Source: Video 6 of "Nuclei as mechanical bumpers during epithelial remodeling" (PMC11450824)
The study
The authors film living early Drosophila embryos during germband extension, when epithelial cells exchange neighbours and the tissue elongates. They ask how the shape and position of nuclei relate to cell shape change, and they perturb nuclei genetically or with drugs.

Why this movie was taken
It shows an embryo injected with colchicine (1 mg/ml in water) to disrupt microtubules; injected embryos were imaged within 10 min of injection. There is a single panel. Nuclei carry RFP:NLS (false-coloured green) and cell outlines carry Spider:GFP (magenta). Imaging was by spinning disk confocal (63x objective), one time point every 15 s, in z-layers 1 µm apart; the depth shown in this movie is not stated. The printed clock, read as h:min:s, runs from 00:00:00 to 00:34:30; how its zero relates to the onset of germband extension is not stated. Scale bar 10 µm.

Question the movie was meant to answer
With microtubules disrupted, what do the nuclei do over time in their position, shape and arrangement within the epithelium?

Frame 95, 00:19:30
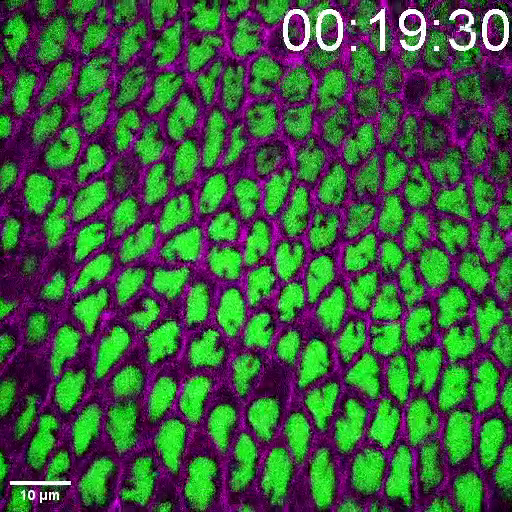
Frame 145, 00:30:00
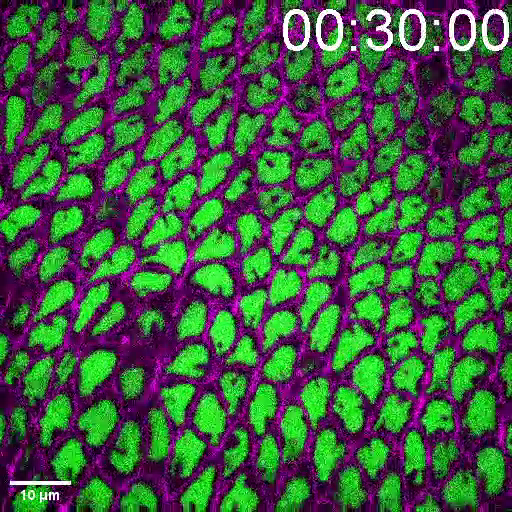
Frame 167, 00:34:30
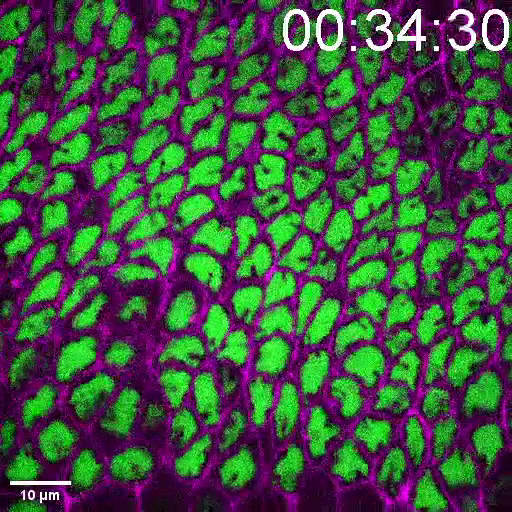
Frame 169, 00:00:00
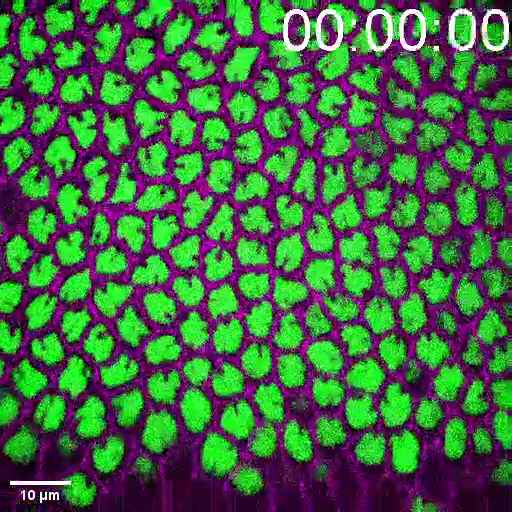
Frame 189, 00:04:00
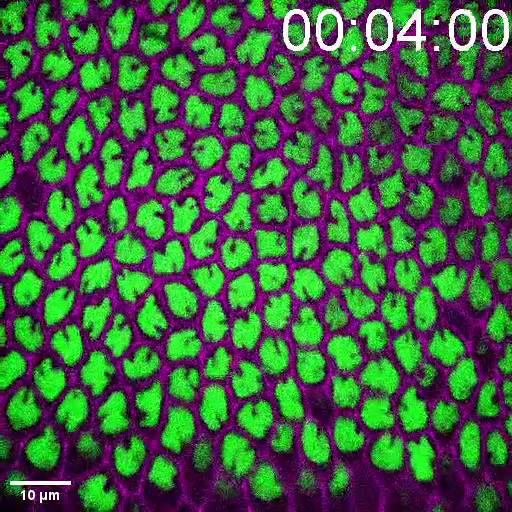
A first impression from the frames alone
Adjacent nuclei pass through the section in opposite directions, as if trading depth. Seen: a notched nucleus contracts to a small crescent between about 27 and 30 min while the faint nucleus in a cell beside it slowly enlarges until about 33 min and then shrinks. A nearby elongated nucleus fades from about 31 min. Tilt or focus drift would not readily move neighbours in opposite directions. Inference: with active dispersal reduced, neighbours may push one another up and down, so depth changes would be anticorrelated between adjacent cells. Independent wandering remains possible.

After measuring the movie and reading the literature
Two nuclei trade size briefly; no tissue-wide rule
In one fly embryo without microtubules, one nucleus shrinks in the imaged slice while one beside it grows for a few minutes, but across the tissue I could not show that neighbours oppose each other more than chance would give.

What cannot be tested comes first. Whether neighbours trade depth needs nuclear positions in 3D, and this movie is one plane of one embryo. The authors recorded 20 layers, so they could test it.

The sighting is correct for all three nuclei named. The notched nucleus falls from 24.0 to 16.2 µm2 between 24 and 30 min; the faint one grows from 12.4 to 19.5 µm2 between about 25 and 33 min, then declines; the elongated one fades from 23.4 to 10.2 µm2. Over 26.75-30 min the first two oppose in both area and brightness. The opposition is brief: their 2-min area changes correlate at -0.97 before 30 min and +0.86 after, while the brightness changes correlate positively throughout. The profiles are about 10 µm apart and do not touch in this plane.

Beyond this pair I found no clear neighbour effect. In 246 neighbour pairs the mean correlation is +0.087 for brightness and -0.030 for area, both with intervals including zero. Strongly opposite neighbours from 26 to 30 min number 3 of 300 by brightness (chance 3.2) and 8 of 300 by area (chance 5.3, p=0.15); in the patch they are at chance. Opposite net area changes occur in 3.8% of near and 4.3% of far pairs.

Some results lean the other way. Very negative correlations are commoner in near than far pairs (10.0% against 6.4%), and area shows weak opposition at 22-26 min (p=0.04 uncorrected) and 26-30 min (p=0.076). The test finds moderate injected coupling (0.3) in 76% of runs but weak coupling (0.15) in 33%. It recovers the authors' pair in Video 10 (-0.70) but no effect across Video 9. Weak or local coupling therefore remains possible.

Size in one plane also says little about direction. A nucleus is widest in its middle, so two nuclei cut on opposite halves can move the same way while one shrinks and the other grows. The crescent around a notch and the smooth faint profile fit that, and patch nuclei dim together; but outline did not predict shrinkage in the field. Opposite size changes thus do not rule out tilt or drift.

The paper already describes nuclei pushing one another apically and basally when deformability is lost as well (Fig 8C, Video 10), not in colchicine alone. In zebrafish retina neighbouring nuclear speeds were uncorrelated. Best reading: one brief coincidence in a loosened patch. Interest is low.

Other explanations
1. Real neighbour push in this pair. For: net area and brightness both oppose over 26.75-30 min; the paper shows such behaviour in kuk plus colchicine. Against: area changes agree after 30 min; brightness changes correlate positively; profiles do not touch in this plane. About 12%.
2. Both nuclei move the same way relative to the plane, cut on opposite halves. For: the paper often finds the notch in the apical surface; the notched nucleus shrinks around its notch, and the faint one is smooth with no visible notch from about frame 60; patch nuclei dim together. Against: notch-like outline does not predict shrinkage (129 nuclei, rho 0.08, p=0.36; patch of 28, rho 0.07, p=0.73). Inferred, untested; about 30%, and can hold within the main explanation.
3. Change of cross-section or rotation without depth movement. For: nuclei deform in this patch. Against: the fading nuclei lose brightness with area. About 20% for part of the change.
4. Artefact (bleaching, compression, saturation). Unlikely for the main changes: two nearby nuclei stay at 211-242 over the same time. Local focus or tissue bending is not excluded.

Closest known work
Nearest: PMC11450824 (opened; source). Same tissue, same idea of nuclei pushing each other up and down, by example in kuk plus colchicine. Left as new: only an unproved single pair in colchicine alone.
PMC7538155 (opened): zebrafish retina; 3D speeds of nuclei against neighbours, sorted by direction, showed no correlation, while crowding matters at population level. Similar negative result, different tissue.
PMC8356022 (opened): mouse photoreceptor nuclei move apically by dynein and drift basally, likely by passive displacement by neighbours. Same proposed mechanism, different cells and timescale.
PMC4309187 (title and opening only): review of crowding and nuclear migration in neuroepithelium.

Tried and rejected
A first segmentation split notched nuclei and was replaced. Lags of 1, 4 and 6 min gave no significant opposition. The outline test for a focal shift was negative. Other movies, neighbour correlations: control area +0.20 (positive), kuk area -0.063 (95% -0.230 to 0.093), Video 9 area +0.037 (-0.212 to 0.276). So the method did not detect a tug-of-war across Video 9 as a whole, where the paper describes it; only the chosen pair in Video 10 shows it. An earlier statement of mine that brightness of the pair never opposed was wrong: net brightness did oppose over 26.75-30 min.

